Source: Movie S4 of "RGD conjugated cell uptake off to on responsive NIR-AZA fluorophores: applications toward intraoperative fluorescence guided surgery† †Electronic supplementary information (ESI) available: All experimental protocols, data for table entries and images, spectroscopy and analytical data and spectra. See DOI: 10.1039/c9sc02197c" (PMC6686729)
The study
The authors make near-infrared dyes joined to integrin-binding RGD peptides or to PEG, for possible use in fluorescence-guided tumour surgery. They compare pH-responsive dyes with an always-on control dye in solution, in cultured cells and in mice carrying tumours.

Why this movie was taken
It is part of the live-cell tests of the dyes. The cells are most likely MDA-MB 231, a human metastatic breast cancer line that expresses integrins, treated with the cyclic-RGD dye, compound 2 (1–5 µM; 5 µM in the related figure). The dye is designed to be weakly fluorescent near neutral pH and brighter in acid (pKa 4.9). One greyscale panel shows widefield near-infrared fluorescence; cells were kept at 37 °C and 5% CO2. The printed clock runs from 0 to 38 min over 77 frames, about 30 s apart. The scale bar's length is not stated for the movie (20 µm in the related figures).

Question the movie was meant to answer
Where in or on the cells is dye fluorescence seen, and does its pattern or brightness change over time?

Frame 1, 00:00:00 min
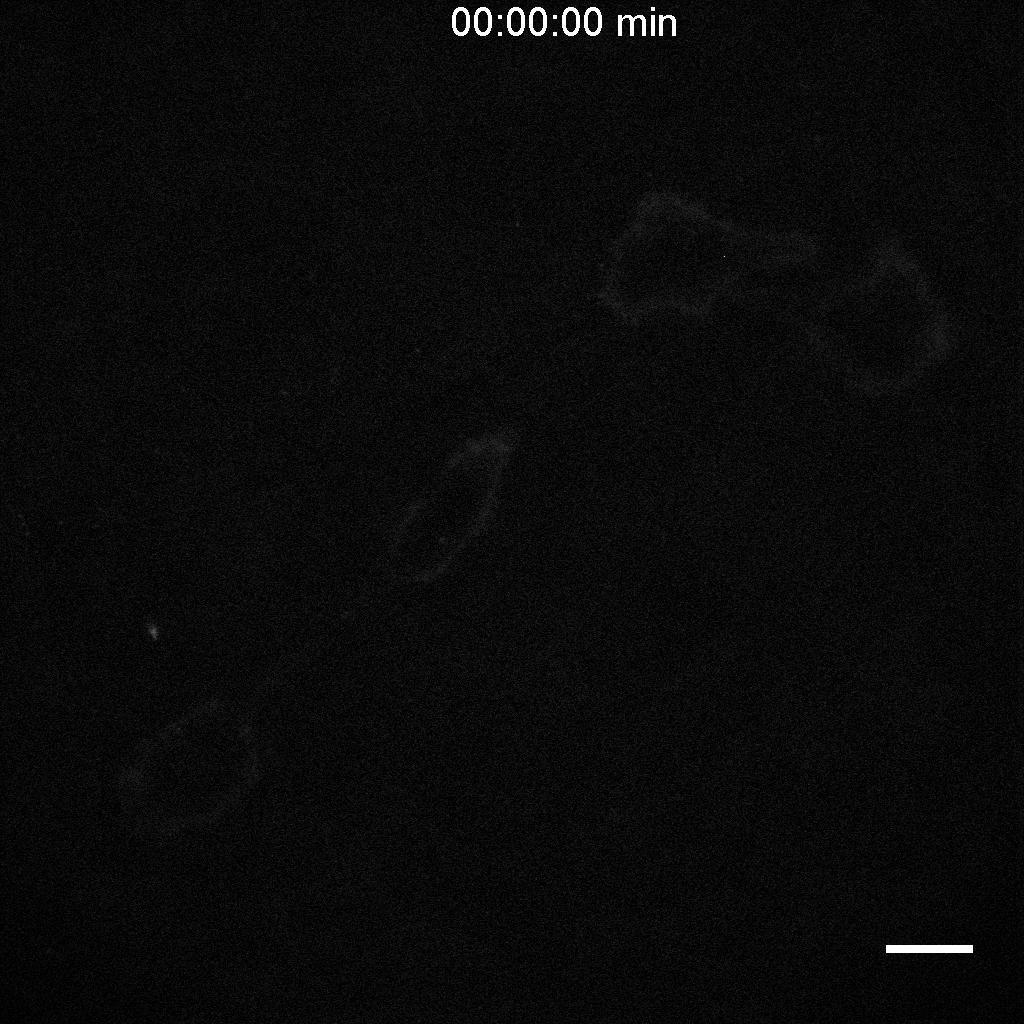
These are most likely MDA-MB 231 breast cancer cells, which grip their surroundings through integrins and continually internalise and recycle these receptors. The dye's cyclic RGD peptide mimics the integrin-binding motif of matrix proteins, so it should dock on the cell surface and be carried inward by endocytosis. In mammalian cells generally, early endosomes are only mildly acidic (about pH 6), while late endosomes and lysosomes reach about 4.5–5. With a pKa of 4.9, the dye should stay mostly dark in medium and at the surface, and brighten substantially only deep in this pathway. The movie therefore tests both delivery and acid activation, and a brightness rise alone would not separate them.

At time zero the cells are barely fluorescent. Four cells, one of them spindle-shaped, show a faint, somewhat broad edge around a dark interior, with almost no bright puncta inside, so there is no sign yet of dye collected in acidic vesicles. The edge signal probably comes from a little dye bound to or lodged in the plasma membrane, though peripheral cytoplasm or autofluorescence could contribute, and integrin binding cannot be told from nonspecific membrane association here. The spindle-shaped cell and the lower cell are already joined by a very faint strand. The medium is dark, as expected for a dye largely switched off near neutral pH. The one bright speck lies outside the cell outlines, perhaps aggregated dye or cell debris.

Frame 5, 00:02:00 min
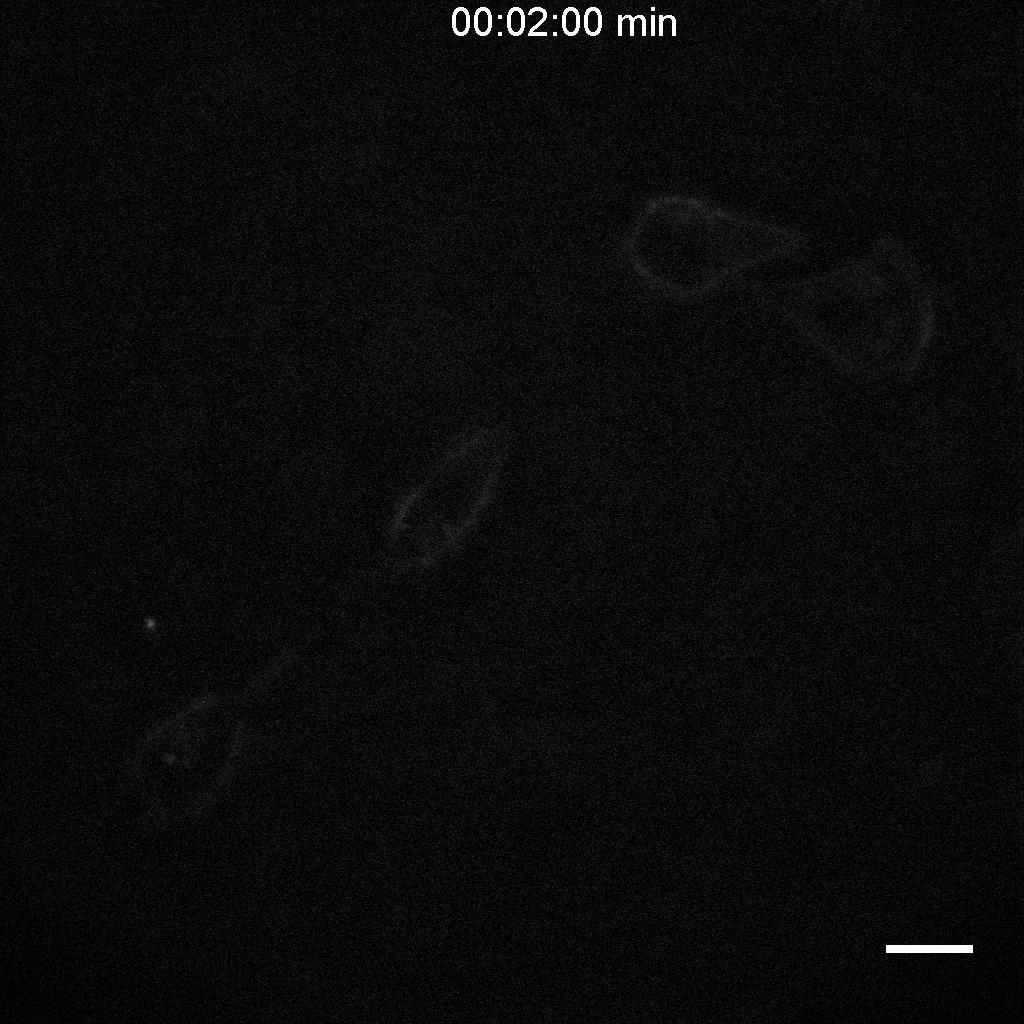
Dye still sits mainly at the cell margins, with the first hint of it inside. The rims read as thinner, smoother lines, which fits a plasma-membrane pool better than peripheral cytoplasm. They brighten only slightly, and the medium stays dark. In the cell beside the bright speck, a small punctum is visible by 1.5 min and persists at 2 min, and faint patches appear inside the rightmost cell. These could be early endocytic vesicles. In other cells endocytic uptake takes only a minute or two, but reaching lysosomes usually takes longer, so strong acid activation is not yet expected; pre-existing vesicles coming into focus are equally possible.

The upper cell changes from an angular outline to a smooth teardrop, mostly in the last 30 s. It may have retracted its edge, but its neighbours' outlines and the outside speck also change, so a focus shift to a higher, rounder section is probably involved. That shift could also sharpen the rims, so added dye binding is unproven.

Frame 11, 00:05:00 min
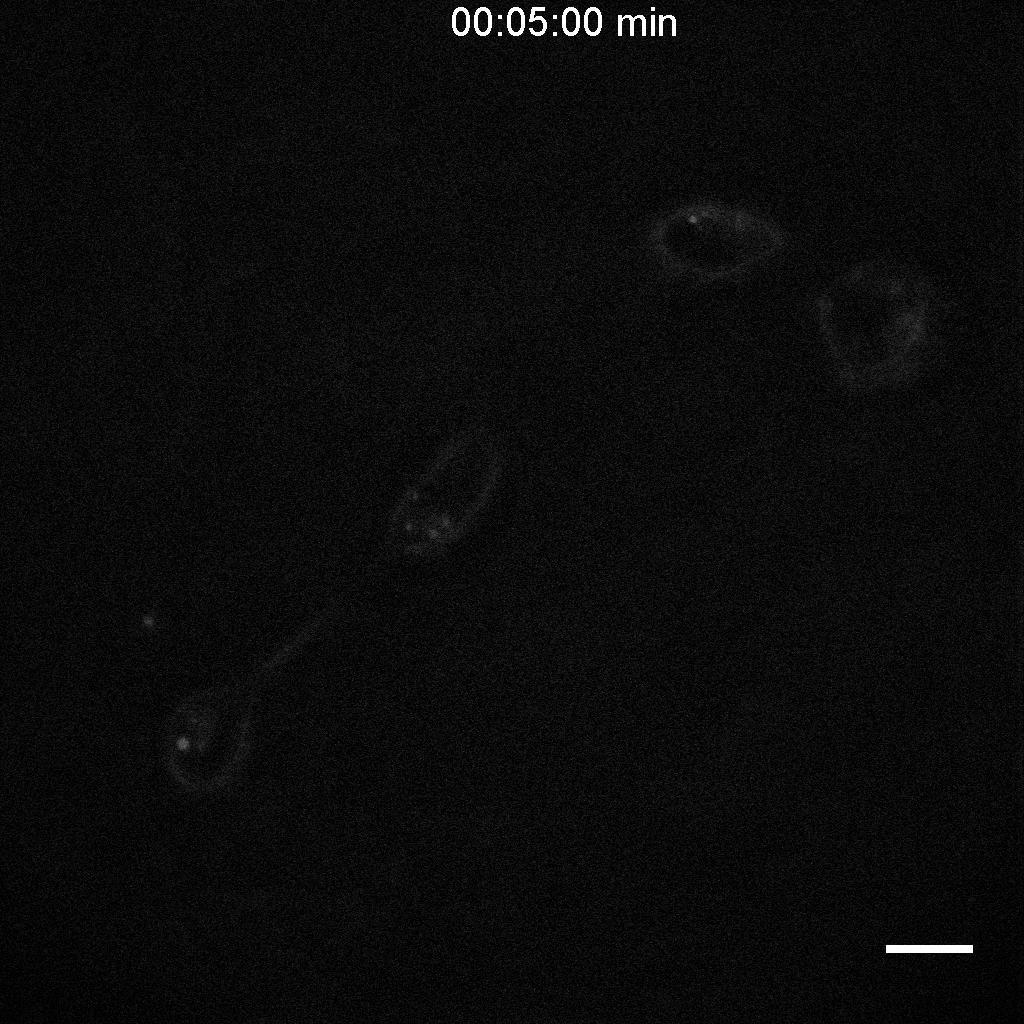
The cells are now collecting dye in discrete internal compartments, most likely endosomes. The spindle-shaped cell gains several puncta, clustered at one end beside a dark area that is probably the nucleus. The lower cell's existing punctum becomes clearly brighter by about 3.5 min, and the upper cell gains spots at 4.5–5 min. The rightmost cell also gains a few faint puncta from 3–4 min, and its whole-cell signal roughly doubles by 5 min, so it takes up dye as early as the others. The rims do not brighten with the puncta, and the outside speck dims, so a general rise in signal cannot explain them and focus drift alone is less likely. With a pKa of 4.9, about 7% of the dye would be protonated at pH 6, against 0.3% at pH 7.4, so concentrated dye in early endosomes could already show without reaching lysosomes.

The rightmost cell rounds up around 4.5 min, widening the gap to the upper cell, which is smaller in outline but still tapered. RGD ligands can weaken integrin adhesion in other cells, but phototoxicity, ordinary motility or a higher focal section could look similar.

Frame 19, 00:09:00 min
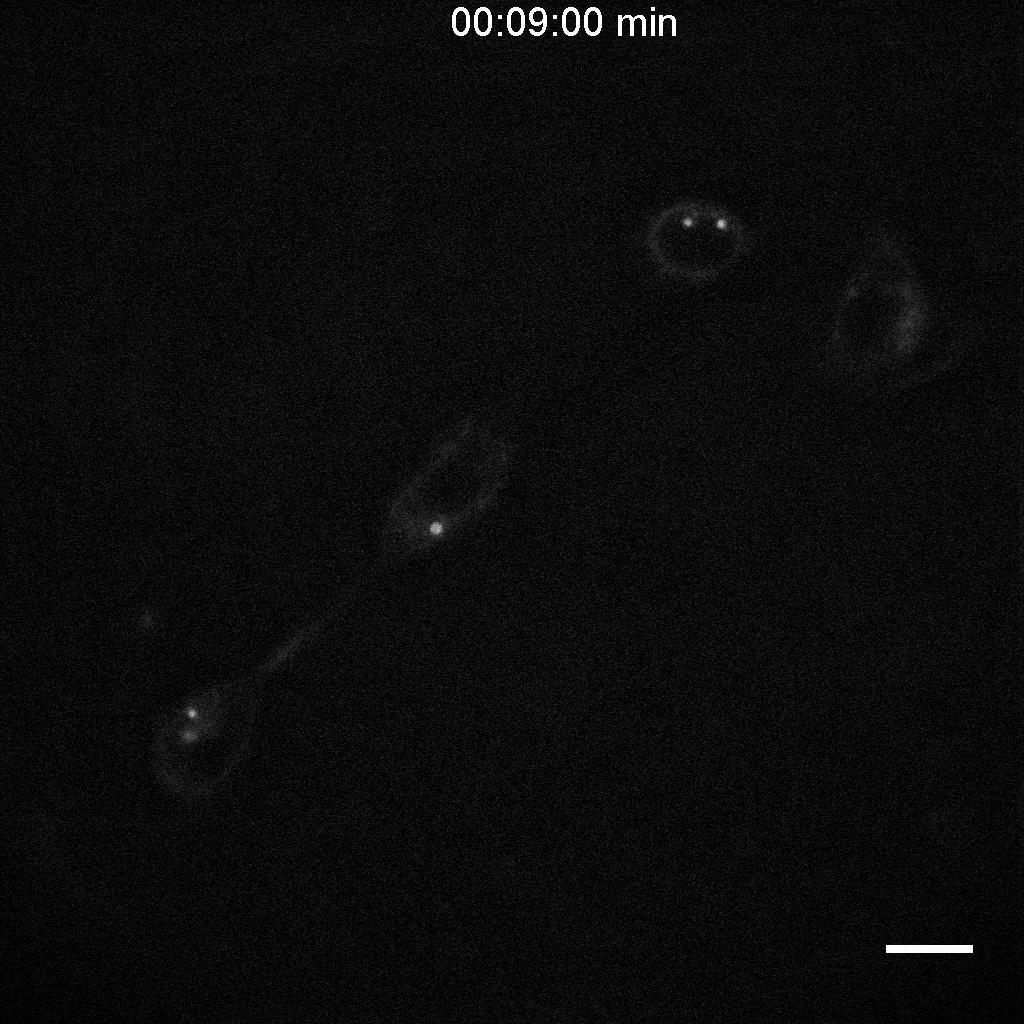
The cells are concentrating dye fluorescence into a few bright compartments, as expected if endosomes are merging and maturing. In the spindle-shaped cell, several dim puncta give way to one dominant spot by about 7 min, which is clearly brighter at 9 min. The upper cell's two puncta brighten, while the rims stay faint. Acidification probably contributes: with a pKa of 4.9, moving from pH 6 to 5.5 would raise the protonated fraction from about 7% to 20%. Continued delivery or fusion could also brighten the spots, and some dim puncta may simply have left focus. In the lower cell, a second spot emerges by 8.5 min, then the original dims, so vesicle movement through the focal plane matters. The rightmost cell shows a brighter diffuse patch along one side and a small, dim punctum near the opposite margin, so it holds dye in vesicles too, only less brightly or less in focus.

The upper cell draws in its taper at 7–8.5 min, while the rightmost cell becomes tapered again, arguing against uniform, progressive detachment. The strand joining the spindle-shaped and lower cells is now continuous, with a thicker segment nearer the lower cell. A retraction fibre, a membrane nanotube or a late cytokinetic bridge could look like this; its faint dye probably marks membrane.

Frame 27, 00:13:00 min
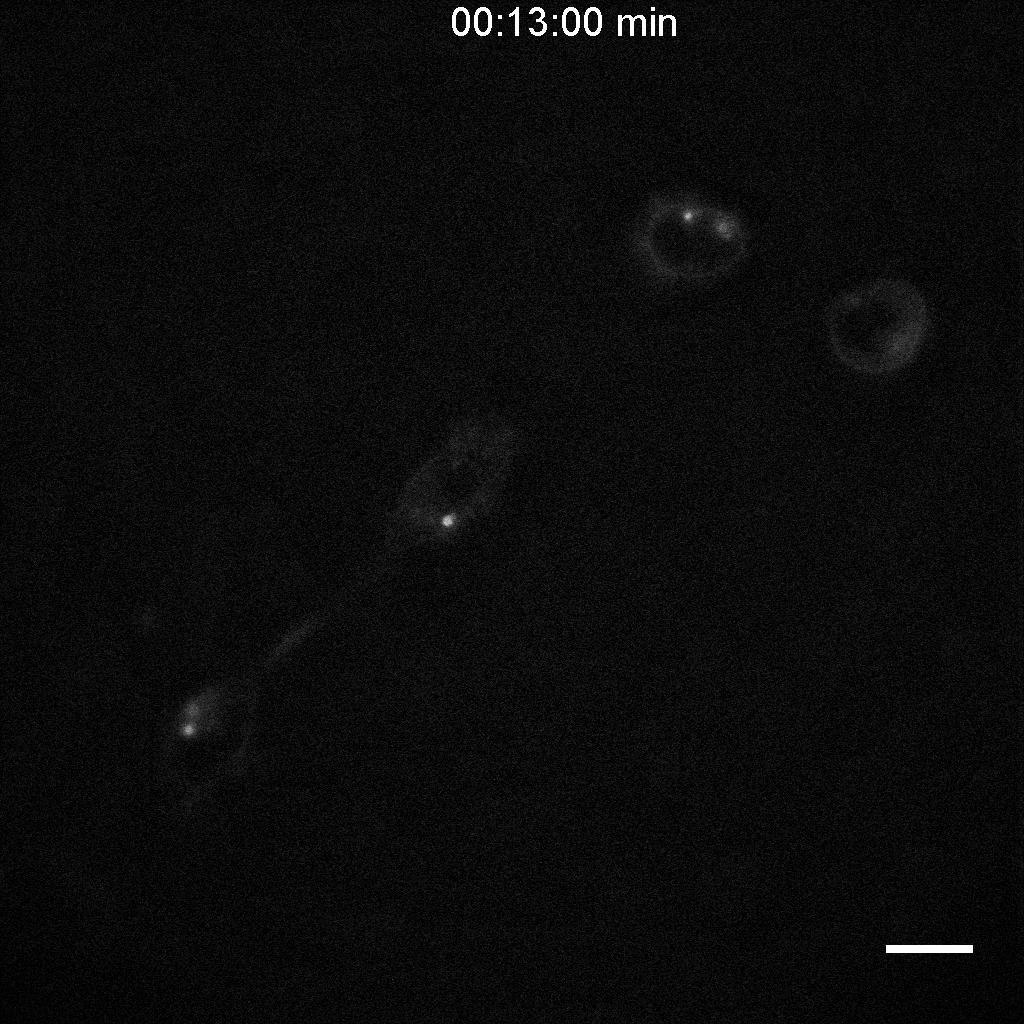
The cells keep their dye in a few long-lived compartments, and most are still gaining signal. Since 9 min whole-cell fluorescence has risen by roughly a third in the upper cell and about a fifth in the rightmost and lower cells, while the dark medium does not brighten. The spindle-shaped cell is the exception: its total and its dominant spot stay almost level. That spot drifts slowly beside the dark, probably nuclear, area, which suggests a confined endosome or lysosome rather than one making long runs along microtubules, although 30 s sampling would miss brief excursions. Continued delivery and acidification could both feed the rise elsewhere, and these signals cannot separate them.

In the lower cell, the two compartments exchange prominence by about 11 min. In the upper cell, one spot spreads into a dimmer patch by 11.5 min while its neighbour stays sharp and the cell's total does not fall, so individual vesicles are probably moving in depth rather than losing acidity.

The rightmost cell rounds up at 11–12.5 min, keeping its broad bright patch and, near the opposite margin, its small punctum. The lower cell meanwhile becomes more tapered, so neither general detachment nor a uniform focus shift explains both; local retraction is plausible.

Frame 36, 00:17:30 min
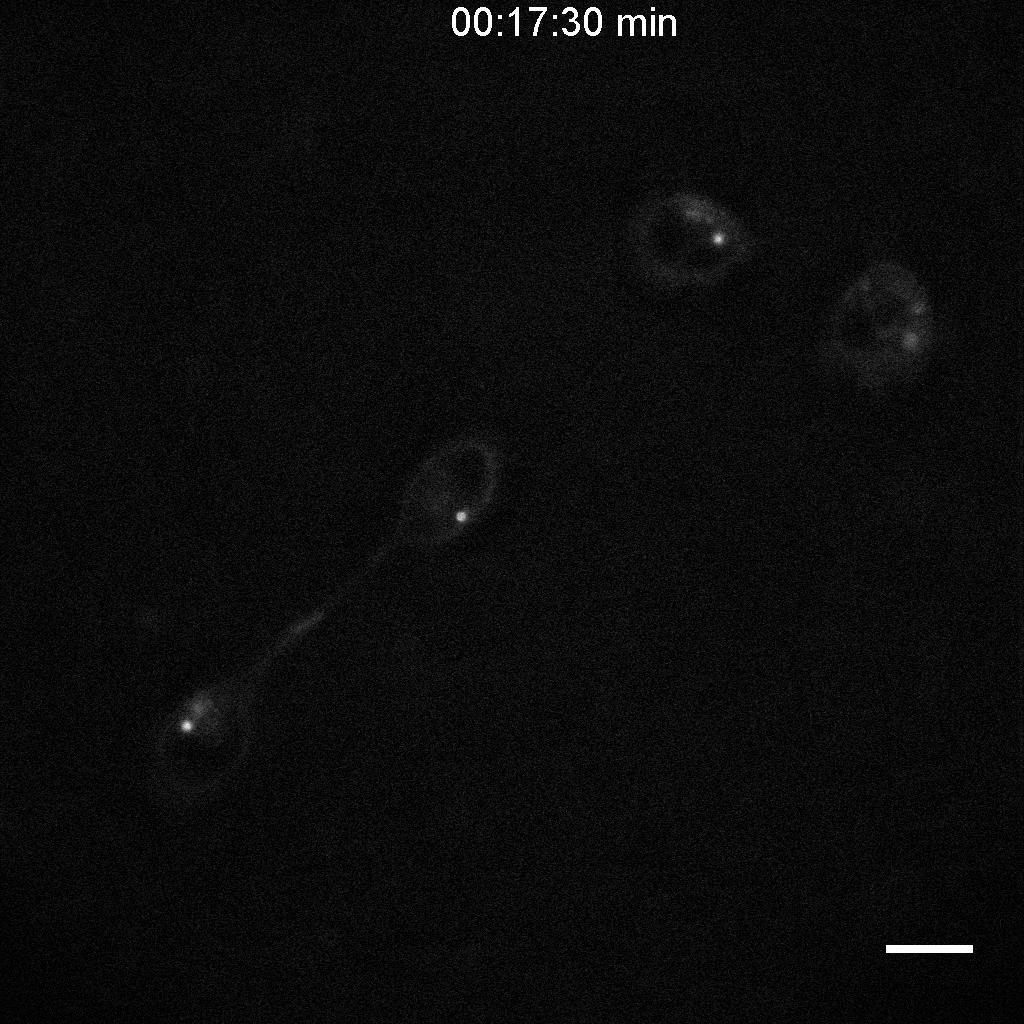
The rightmost cell's internal compartments now come into clear view. It stays rounded with a broad patch until about 15 min, then changes outline, and from about 16.5 min distinct puncta stand out, the brightest within the old patch. Its total signal has climbed in step with the upper cell's, and one small punctum was visible earlier, so it held vesicles all along and does not lag in uptake; focus probably hid them.

The upper cell supports movement in depth: its blurred patch sharpens into the dominant spot by 14 min while its neighbour blurs. In the lower cell, both compartments are sharp until about 16 min, then one fades. The spindle-shaped cell's spot and total hold their brightness, so further activation is not evident there.

The spindle-shaped cell draws in its far end and becomes a teardrop, and its strand to the lower cell persists. The strand's thicker segment has shifted by about 10 µm since 9 min, away from the lower cell and toward the spindle-shaped one (taking the scale bar as 20 µm). A membrane swelling or cargo travelling along a nanotube or retraction fibre would move like this; a fixed midbody would do so only if the strand itself slid or was drawn in.

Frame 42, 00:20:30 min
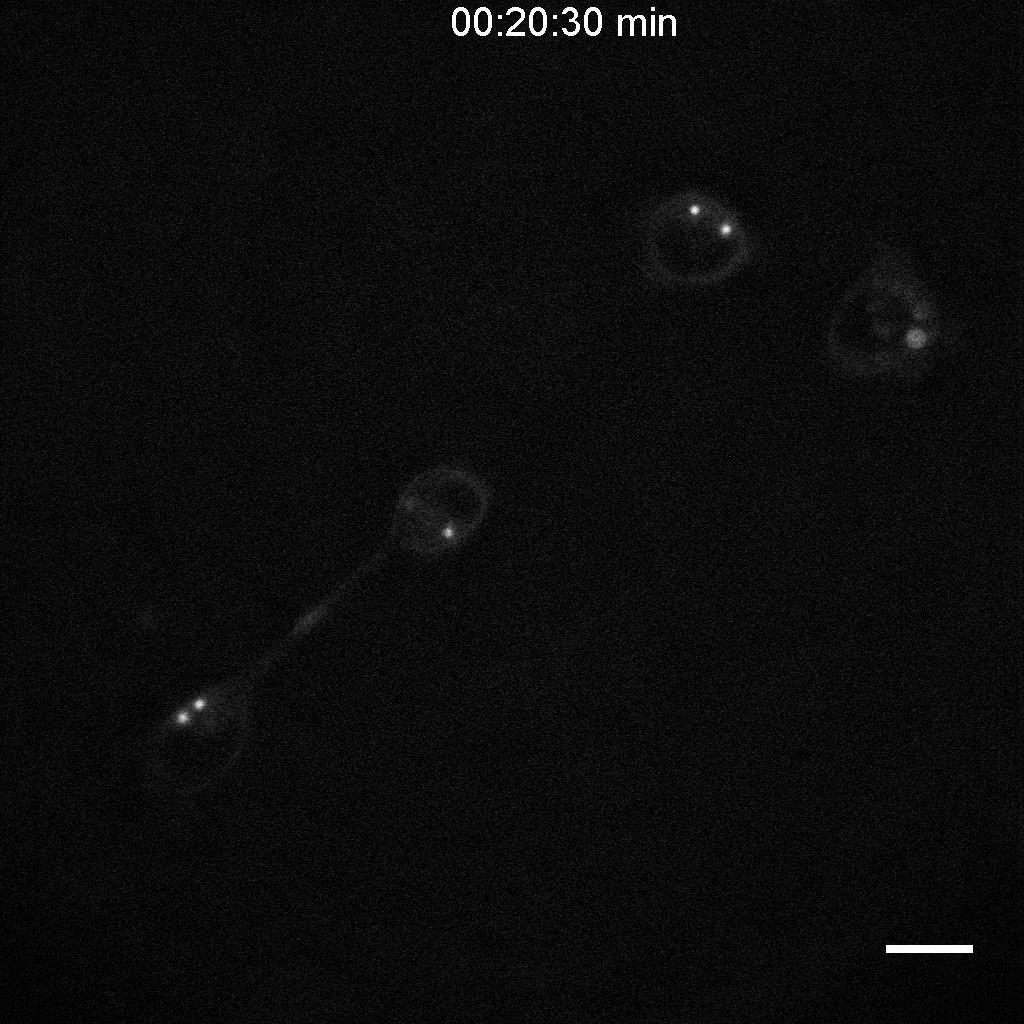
The rightmost cell's brightest compartment becomes a broad, even disc at 18 min, about 4–5 µm across if the scale bar is 20 µm, against about 2–2.5 µm for the sharp spots in the other cells. The authors' title for this movie refers to large acidic vesicles, and MDA-MB 231 cells are known to contain them (PMC11174088), so an enlarged endosome or lysosome is a good candidate. It widens within 30 s, however, as its signal nearly doubles, so fusion, rapid swelling or movement through focus could each contribute.

The other cells keep the same few compartments. In the upper cell, the blurred patch resharpens into a spot by 19 min; its neighbour then blurs and recovers by 20:30. The lower cell's faded second compartment also returns from about 18:30. The spindle-shaped cell's spot dims at 18:30–20 min and recovers by 20:30. These recoveries favour movement through focus over repeated loss and regain of acidity, and the medium stays dark.

The spindle-shaped cell rounds up and shifts toward the lower cell, carrying its spot along, as actomyosin contraction could do. The strand persists, its thick segment nearly stationary in these three minutes and roughly midway between the cells. That position suits a midbody, but its earlier travel fits a moving swelling better, and no tubulin or midbody marker can decide.

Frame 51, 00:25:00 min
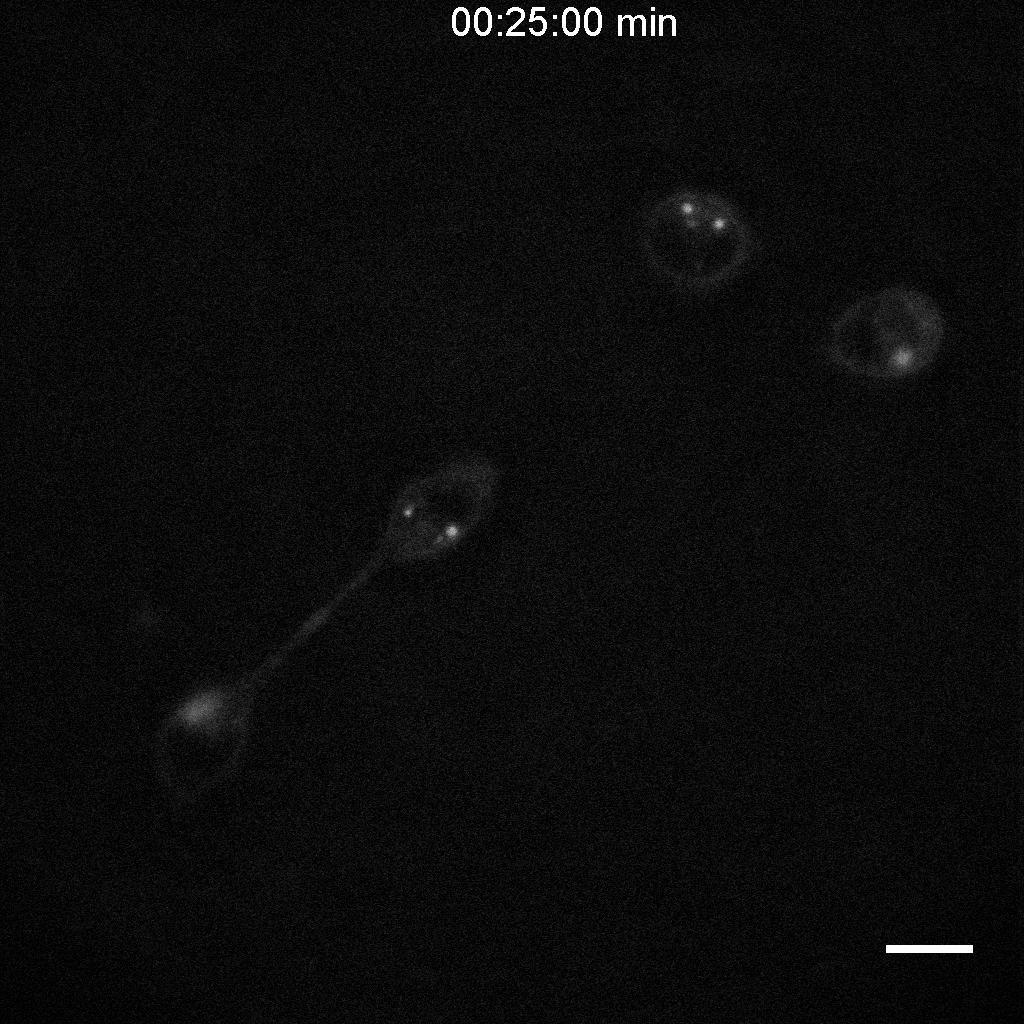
The cells still confine most bright signal to a few compartments, whose changes fit movement in depth better than loss of acidity. In the lower cell, one compartment begins to blur by 21–22 min, and both have merged into a broad patch by 25 min, yet the cell's total signal does not fall. Neutralisation should dim the pH-sensitive dye rather than spread it, and leakage should disperse it into near-neutral cytosol, where it would darken. Meanwhile, the spindle-shaped cell's faint patch near the strand resolves into a small punctum, and another appears beside its dominant spot, so a uniform focus shift is unlikely. Its whole-cell signal rises by about a sixth, and the rightmost cell's by a similar amount, so dye is still being delivered, activated or both. A faint third punctum in the upper cell could be a newly filled endosome or one entering focus.

The rightmost cell's disc narrows to about 3 µm at 21:30, then blurs, with a brighter centre at 25 min. Even at its sharpest it is wider than the other cells' spots, so a large vesicle that moves through focus explains it better than a small defocused one. This cell withdraws its upper projection and rounds up, while the spindle-shaped cell re-extends its far end, so its earlier rounding was reversible. The strand persists with a slimmer thick segment, still closer to midway than to either cell.

